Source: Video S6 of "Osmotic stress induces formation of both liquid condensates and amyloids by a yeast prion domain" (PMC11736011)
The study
The authors express fluorescently tagged parts of Sup35, a translation release factor with a prion domain, in living budding yeast, expose the cells to hyperosmotic solutions, and examine by fluorescence microscopy how the protein is arranged in the cells.

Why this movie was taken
It follows individual cells during continuous stress. The cells are Saccharomyces cerevisiae without pre-existing prions ([psi- pin-]) whose chromosomal SUP35 lacks the N and M regions (sup35-ΔNM). They carry the Sup35 prion domain (N) of a distantly related yeast, Ogataea methanolica, fused to YFP and overproduced from a copper-inducible promoter with 100 µM CuSO4. The cells are in 1 M KCl. Green is the YFP-tagged protein; no other marker is described. Single panel, time-lapse fluorescence, one frame per 10 min for 90 min in total, according to the legend; no clock or scale bar is visible in the frames supplied. The file has about 17 distinct frames, more than that interval implies, so exact frame times are unsure.

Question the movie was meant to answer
Does the distribution or shape of the YFP signal within individual cells change during continued incubation in 1 M KCl, and if so, how and when?

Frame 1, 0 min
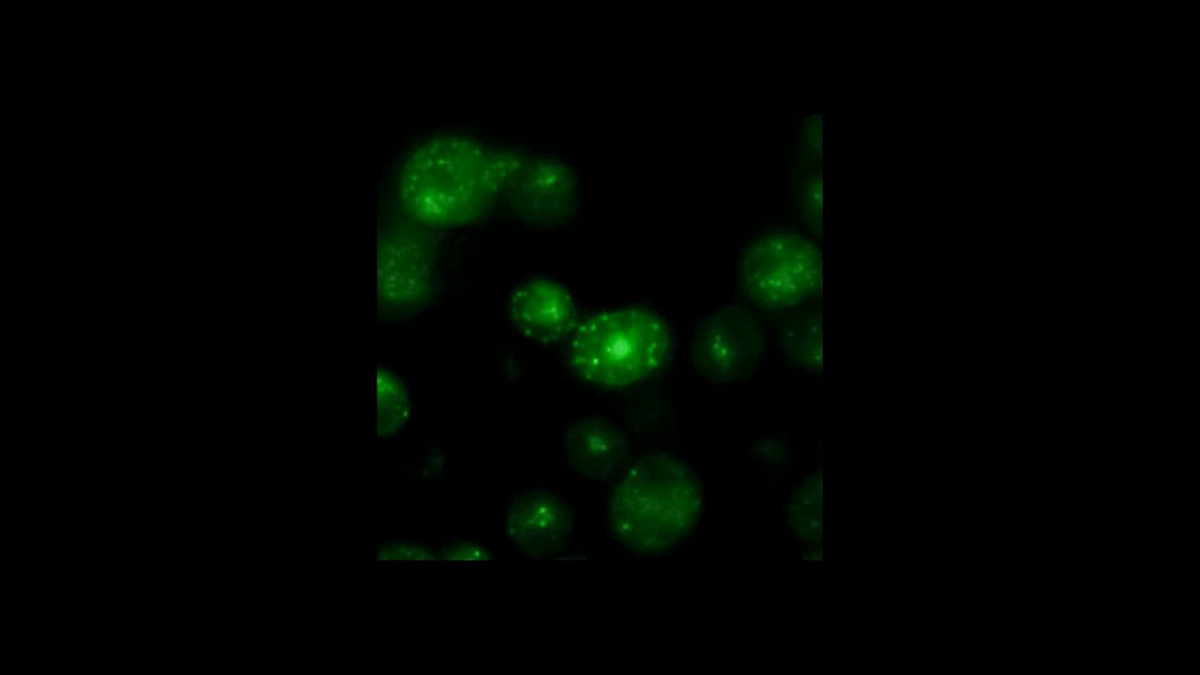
These budding yeast are making a foreign prion domain in a background built to isolate its behaviour. Sup35 (eRF3) works with Sup45 to end translation through its C-terminal GTPase domain. The sup35-ΔNM cells keep that domain, so they can live, but have no native prion domain for the *O. methanolica* N-YFP to join, and being [psi- pin-] they have no pre-existing prion to seed it. In 1 M KCl, yeast quickly lose water, which crowds the cytoplasm, then typically recover volume by accumulating glycerol through the HOG pathway. The movie asks whether crowding drives the protein to assemble, and whether those assemblies change as stress continues.

N-YFP is already divided between a soluble pool and assemblies: nearly every cell has a diffuse cytoplasmic haze plus small foci. In the neighbouring central pair, foci line the cell periphery, and the larger partner also holds one big, compact interior body. Several dimmer cells instead gather foci into one interior cluster, perhaps squeezed beside the vacuole. Brightness varies widely, probably reflecting uneven expression. With no pre-stress frame, I can't say KCl caused these foci, since overproduction alone might, and shape alone cannot separate liquid-like condensates from amyloid.

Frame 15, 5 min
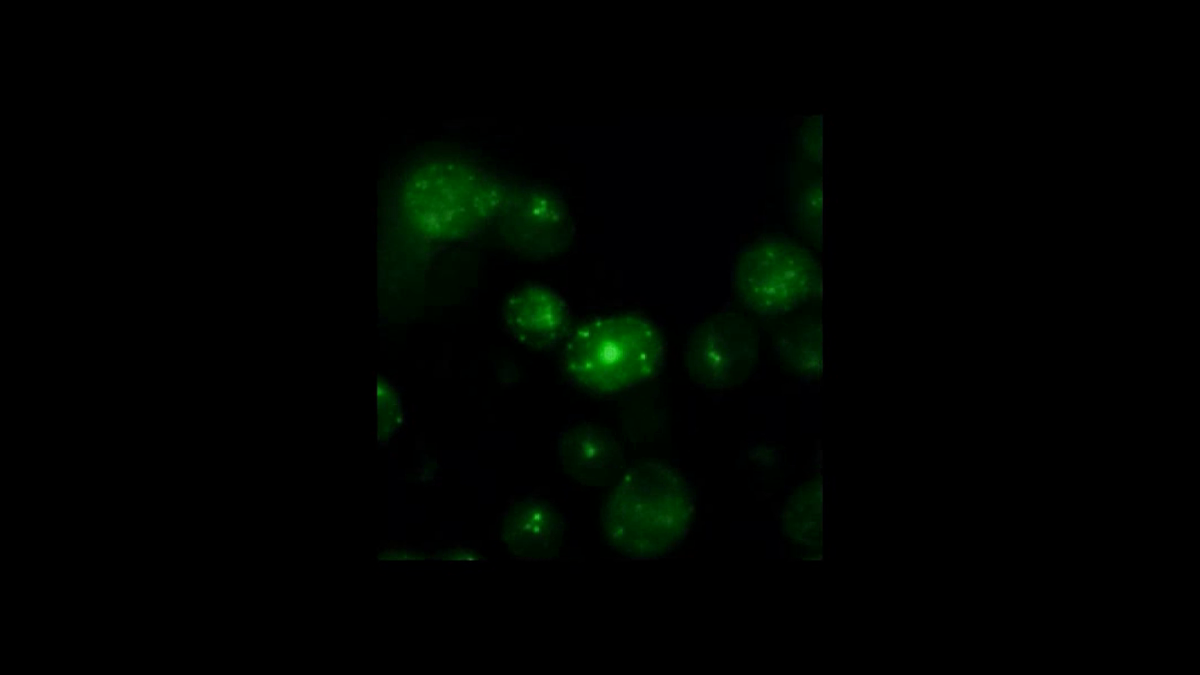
N-YFP foci have moved during one step of the legend's 10 min interval and may be starting to gather into fewer sites, while the largest assembly persists. In the larger central cell, peripheral foci have shifted and look sparser, but its compact interior body keeps its place and roughly its size. In two dim cells below, the interior clusters have tightened, one into a nearly single spot and the other into a few distinct spots. Small assemblies could be colliding and sticking or fusing, or simply being swept together by cytoplasmic flow and organelles. I see no clear fusion, and this step also shifts the focal plane: the upper dim cell's blurred patch resolves into several foci, and a cell at the edge fades almost out of view.

N-YFP signal drops by about 10-30% in every cell I can compare, whatever its foci are doing. A loss shared so widely points to focus, illumination or bleaching rather than to soluble N-YFP joining assemblies. The central cells do not swell, so there is no visible volume recovery to tie to the rearrangement.

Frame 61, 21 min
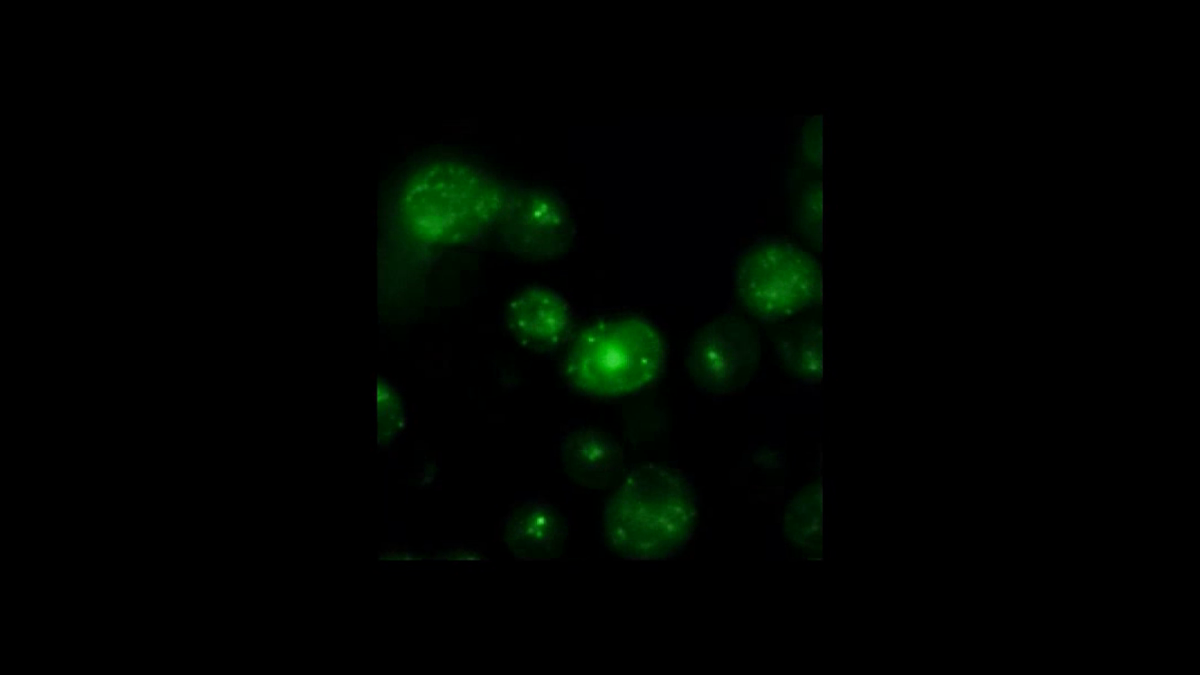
N-YFP assemblies are being rearranged without a consistent trend toward fewer, larger bodies. In the larger central cell, fewer separate peripheral foci are visible, and a short arc now curves beside the big interior body. In the large cell at the upper edge of the group, foci line up in a curved row just inside the periphery. These arcs could be foci joining into fibres: in [PIN+] yeast overproducing the Sup35 prion domain, several early foci can coalesce into a single line (PMC5427932). They could also be spots held along a membrane such as the vacuole's. I can't resolve which.

The tightening I noted earlier in one dim cell now looks unreliable: its near-single spot is a loose cluster again, so focus or rotation probably explains it. The big body's softer outline is likely defocus too, rather than dissolution.

The arcs appear between one exposure and the next, about 10 min apart, so I cannot say whether they formed gradually or suddenly. Signal rises again in every cell, so the earlier dimming was not a steady loss of N-YFP. Cell sizes still show no clear recovery.

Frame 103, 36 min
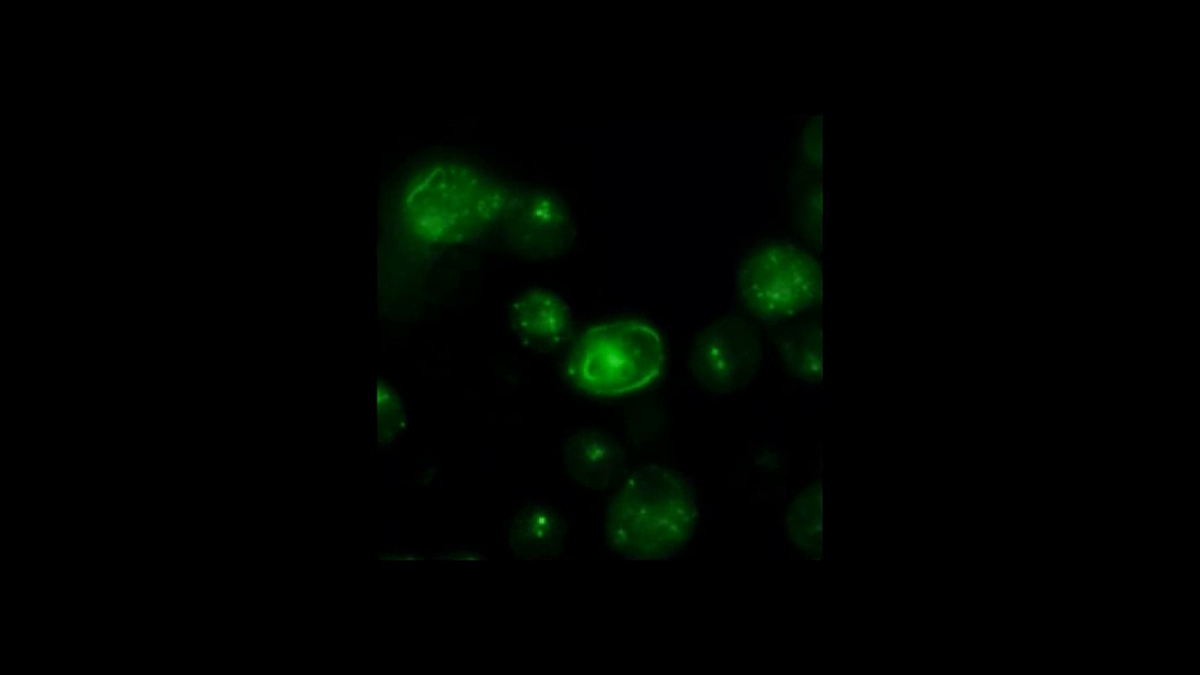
N-YFP in two bright cells has turned from foci and short arcs into long fibres within one 10 min step between exposures. In the larger central cell, continuous strands now run beneath the periphery and a thick loop curves around the interior, starting where the short arc lay. Most of its separate foci are gone, the compact body has lost its brightest core and become irregular, and haze has cleared from one end. Its total signal hardly changes, so N-YFP has probably been redistributed from foci and body into fibres. In the large upper-edge cell, the row of foci has become one hooked fibre. Both cases strengthen the fibre reading of the earlier arcs. The neighbouring central cell keeps its sharp foci, so defocus alone cannot explain the change.

A rare nucleation followed by templated growth, fed by foci, the large body and soluble protein, would produce this. The actual growth speed is hidden between exposures. Overproduced Sup35 prion domain forms similar rings and lines during prion formation in [PIN+] yeast (PMC5427932), but shape is not proof of amyloid. Most other cells stay punctate under the same KCl, so nucleation is probably stochastic, perhaps favoured by high expression.

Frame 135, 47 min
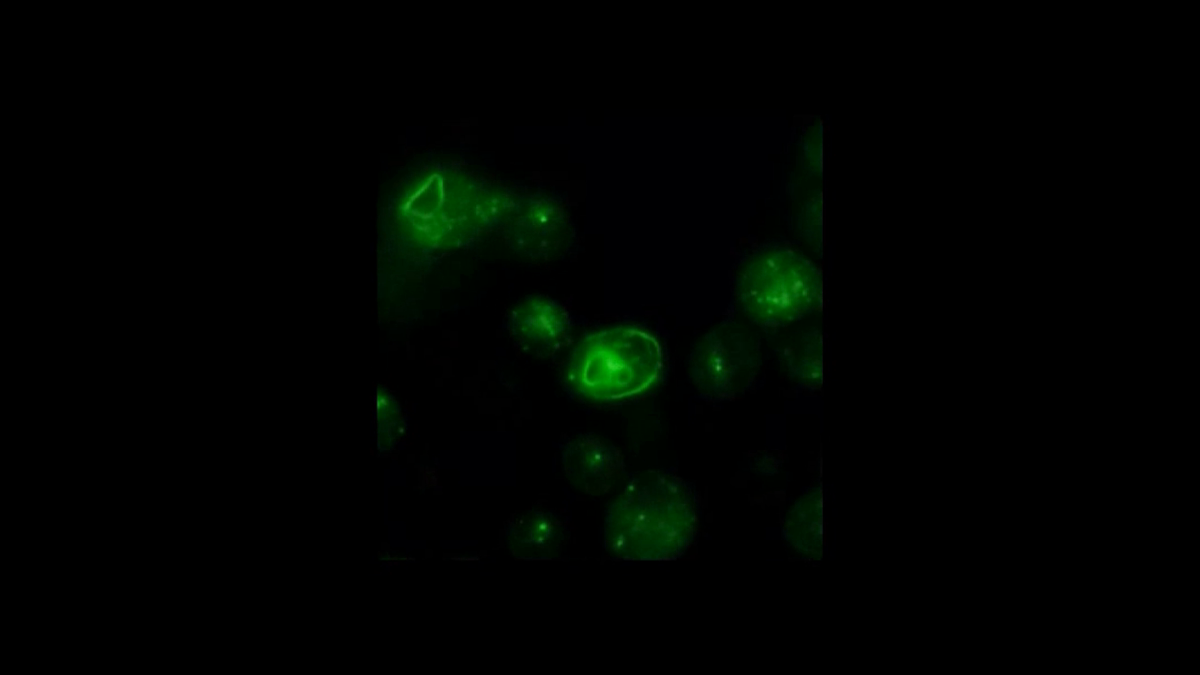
N-YFP fibres are still extending in cells that have already switched. In the upper-edge cell, the hooked fibre gains a second side in the intervening exposure, nearly outlining a loop, and its faint base now fills in to leave a closed, sharp-cornered loop while many scattered foci in the cell body fade. That fits a bundle growing over tens of minutes on foci and soluble protein and bending where the cell confines it, although a focal shift could reveal more of an existing loop and blur the foci.

The larger central cell keeps its peripheral strands, and a small second ring becomes clear beside the thick interior loop. Both dark centres could be organelles that fibres wrap around, but no membrane marker shows this.

The smaller central neighbour's interior streak, already present in earlier exposures, has lengthened among its remaining foci, so a third cell may be starting to convert. In two dim cells, loose clusters have reduced to one main spot each; because the central dim cell is in good focus, merging or shrinkage of foci is plausible. The small lower-edge cell has lost about 70% of its outer haze since the start, against about 10% in a dim cell beside the central pair, while its compact spots stay sharp. Its spots may be taking up soluble N-YFP, though its total signal also falls, so sinking out of focus or loss of protein could contribute.

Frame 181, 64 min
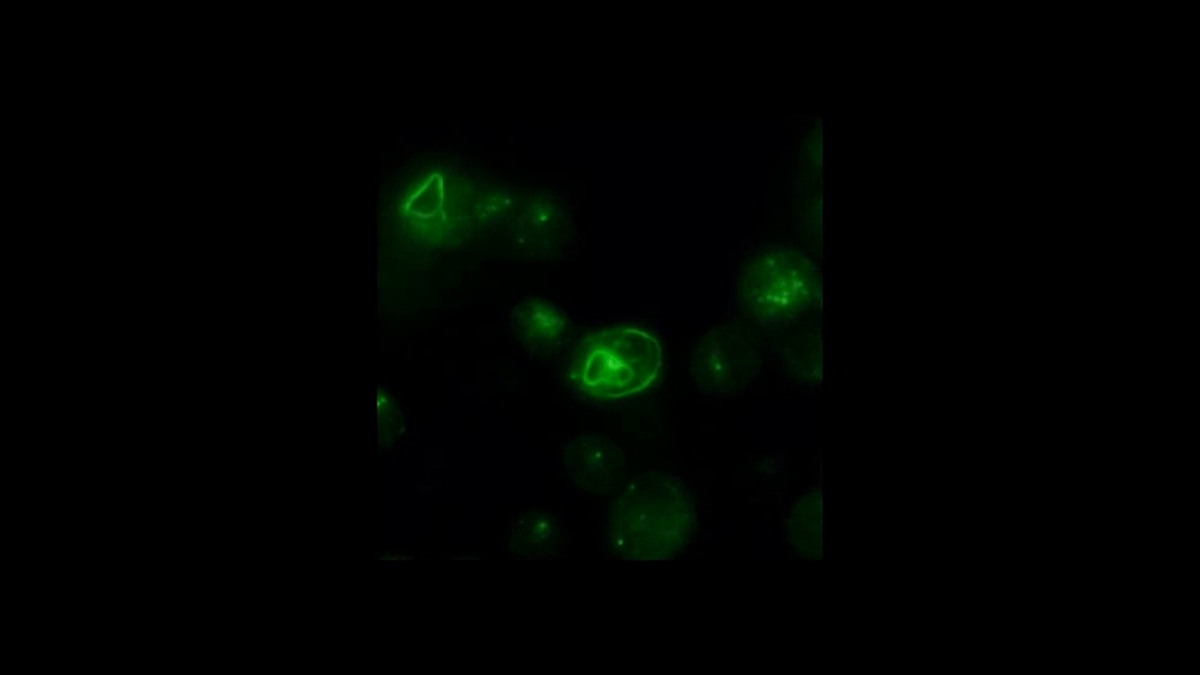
N-YFP fibres have settled into a lasting architecture. In the upper-edge cell, the loop keeps its sharp corners, with a short tail now clear beside it, while the speckles around it have faded to smooth haze. The larger central cell holds the same peripheral strands and paired interior rings. A liquid assembly would tend to round up, so these persistent corners point to stiff, solid-like bundles, consistent with amyloid but not proof of it. The loop no longer lengthens in this step, and haze on its far side has fallen by about a quarter since 40 min relative to a fibre-free cell. Growth has probably slowed as local protein runs down.

The smaller central neighbour loses its peripheral foci, leaving a broad but still elongated interior patch, and its outer haze thins. Most other cells are at their sharpest here, so a whole-field defocus does not explain this. Its N-YFP may be gathering inward, or this cell may have tilted. The bright punctate cell still keeps many separate foci, so an hour of KCl has not converted every cell.

All cells, with or without fibres, dim together by about 15-30% in this step, so the drop is mostly illumination, focus or bleaching rather than consumption of N-YFP.

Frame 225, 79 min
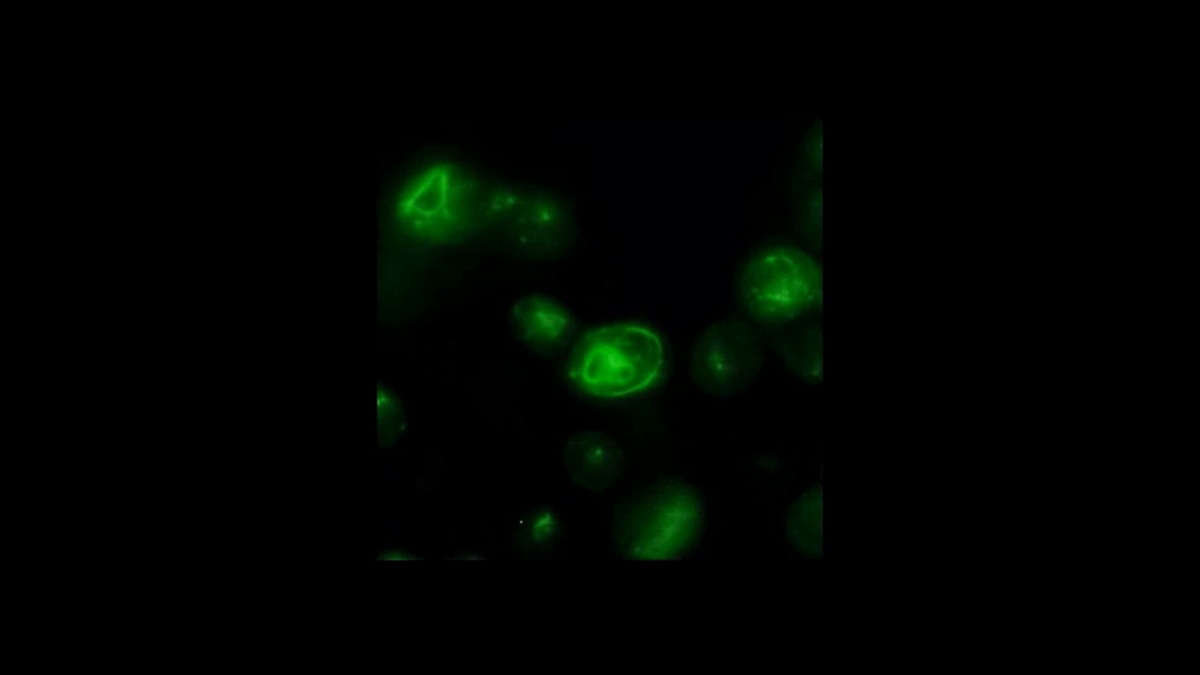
N-YFP now appears to be forming fibres in more cells, so conversion looks staggered rather than a single early wave. In the small cell at the lower edge, the compact spot lengthens into a short streak in the 70 min exposure and a splayed bundle in the next. This cell began about as dim as the cells that remain punctate, and haze near its margin is now almost gone, so low expression does not rule out a bundle; the soluble pool may have fed it. In the bright punctate cell, a faint curved line appears near the periphery at 70 min and is clearer now, resembling the arcs that preceded fibres in the upper-edge cell, although its interior cluster of foci remains. My use of that cell as a non-converter therefore looks premature. Delayed, independent nucleation would explain this spread.

The large lower cell loses its discrete foci and gains a broad, blurred band, possibly a bundle out of focus. Its outline shifts and narrows at the same time, so it may have rolled or lifted. The established loop and rings keep their architecture but blur, so a focal shift could be revealing some existing fibres. Signal rises in every measured cell, reversing the earlier shared dimming. Illumination or focus explains that better than new synthesis, and it argues against bleaching as the main cause of the drop. Two dim cells keep single main spots.

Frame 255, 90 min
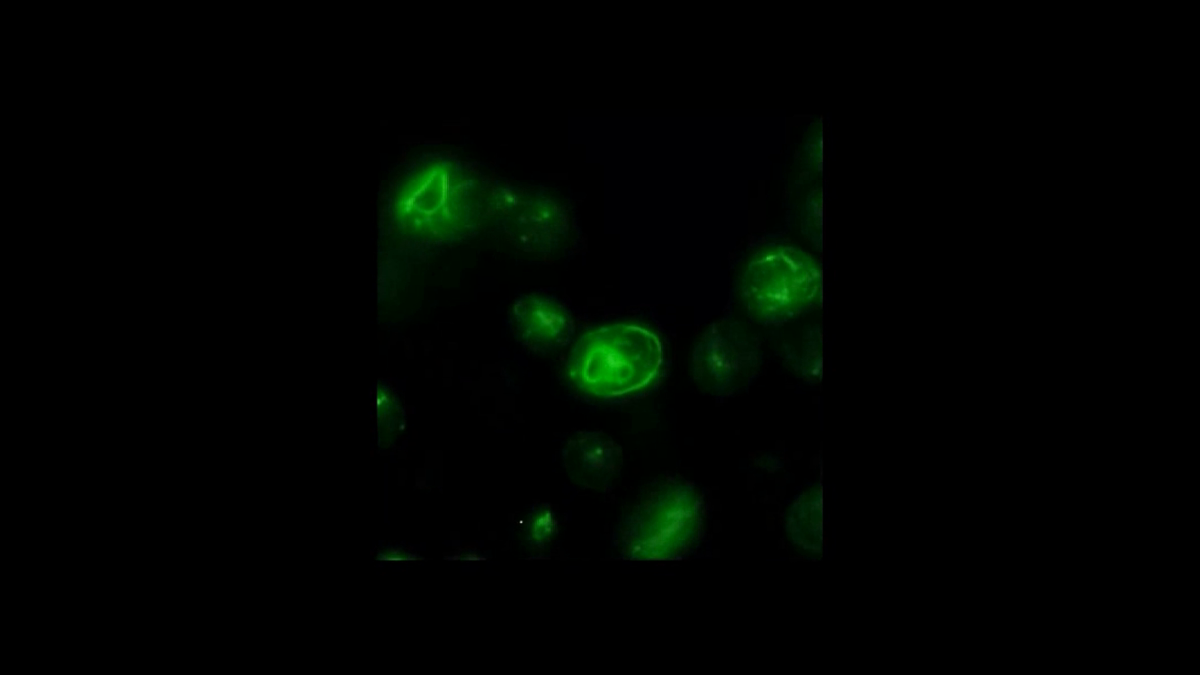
N-YFP fibre formation is still spreading late in the stress, and the bright cell that stayed punctate for about an hour now looks at least partly converted. Its curved line has resolved into distinct straight and bent strands under the periphery, with another along its far side, while a cluster of interior foci persists. These strands sharpen in the last 10 min step. The established loop and rings hold their shape, so a whole-field focus change is unlikely to explain it, though this cell could have rotated. This supports delayed, independent nucleation, with growth over tens of minutes that has not yet used up the cell's foci.

The older fibres barely change, as expected of stable, slowly exchanging bundles. A faint arc beside the upper-edge loop may be a new strand or one coming into focus. In the lobe beside that cell, N-YFP forms no fibre; its several foci are now reduced to one main spot, so foci may be merging or one may be growing at the others' expense. In the small lower-edge cell, the splayed bundle looks more compact and hooked, perhaps bent by confinement.

Several dim cells remain punctate, which a concentration threshold could explain, but the equally dim lower-edge cell has formed a bundle, so chance must matter too. Without an unstressed control or an amyloid test, KCl's role and the fibres' amyloid nature remain inferences.

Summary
Overproduced *O. methanolica* N-YFP starts as a soluble pool plus many foci. In some cells under 1 M KCl it reorganises into long fibres. The movie contains ten exposures, matching the legend's 10 min interval. From 0 to 20 min the foci move and regroup, and short arcs appear in two bright cells. By 30 min both contain continuous fibres where the arcs lay. By 50 min the upper-edge cell has a closed, sharp-cornered loop, and the larger central cell has peripheral strands and interior rings. This architecture persists to 90 min. More cells change late: the small lower-edge cell has a streak at 70 and a bundle by 80 min, and the bright punctate cell has a faint arc at 70 and strands by 90 min while keeping interior foci. Several dim cells keep only spots, in some cases reduced to one main spot.

Staggered onset, growth over tens of minutes and lasting shape fit rare nucleation, then templated addition of N-YFP from foci and the soluble pool. Two observations support redistribution: the central cell's total signal is nearly unchanged as its fibres appear, and outer haze falls in the lower-edge cell far more than in a fibre-free cell. The movie does not track transfer of protein directly. Brightness rises and falls in all cells together, so raw haze changes mostly reflect illumination or focus.

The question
Yes: within individual cells, N-YFP changes from foci to loops, rings and strands. The movie answers clearly that this happens in at least two cells: compare 0 and 20 min (foci, with arcs by 20) with 50 and 60 min (fibres), the switch falling between the 20 and 30 min exposures. The bright cell that is punctate at 60 min and stranded at 90 min is a strong third case. The small lower-edge cell is a probable fourth; the smaller central neighbour's lengthening streak and the large lower cell's blurred band are uncertain. Timing is known to about 10 min, so growth within a step is unseen. The movie cannot show that KCl caused the change, or that the fibres are amyloid, without an unstressed control and amyloid tests. In related work, overproduced *S. cerevisiae* Sup35N-YFP forms foci even without stress, and 1 M KCl promotes them strongly (PMC13566377).

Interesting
1. The upper-edge cell's fibre loop does not visibly extend into the attached lobe, which stays punctate throughout and ends with one main spot. If the lobe is a bud, the neck could limit passage, but in the companion movie without added copper a strand appears to run from a large cell into its smaller attached partner late in stress, so a neck is not always a barrier. Confidence is low, since the lobe could be a separate cell. A septin marker, z-stacks and photobleaching across the junction would test this.

2. The larger central cell's compact body occupied roughly the place where the ringed mass later formed, and it lost its brightest core as fibres appeared. It may have been a precursor that hardened or a reservoir that fed fibres. Confidence is moderate for the position, low for the role. Photobleaching recovery before and after conversion, or photoconverting the body to follow its protein, would distinguish these.

3. Loops and rings enclose dark spaces, so fibres may wrap around or indent organelles such as the vacuole. Confidence is moderate for the dark spaces, low for what they are. Vacuolar (FM4-64) and nuclear markers with three-dimensional imaging would show what they enclose, and whether organelle shape changes.

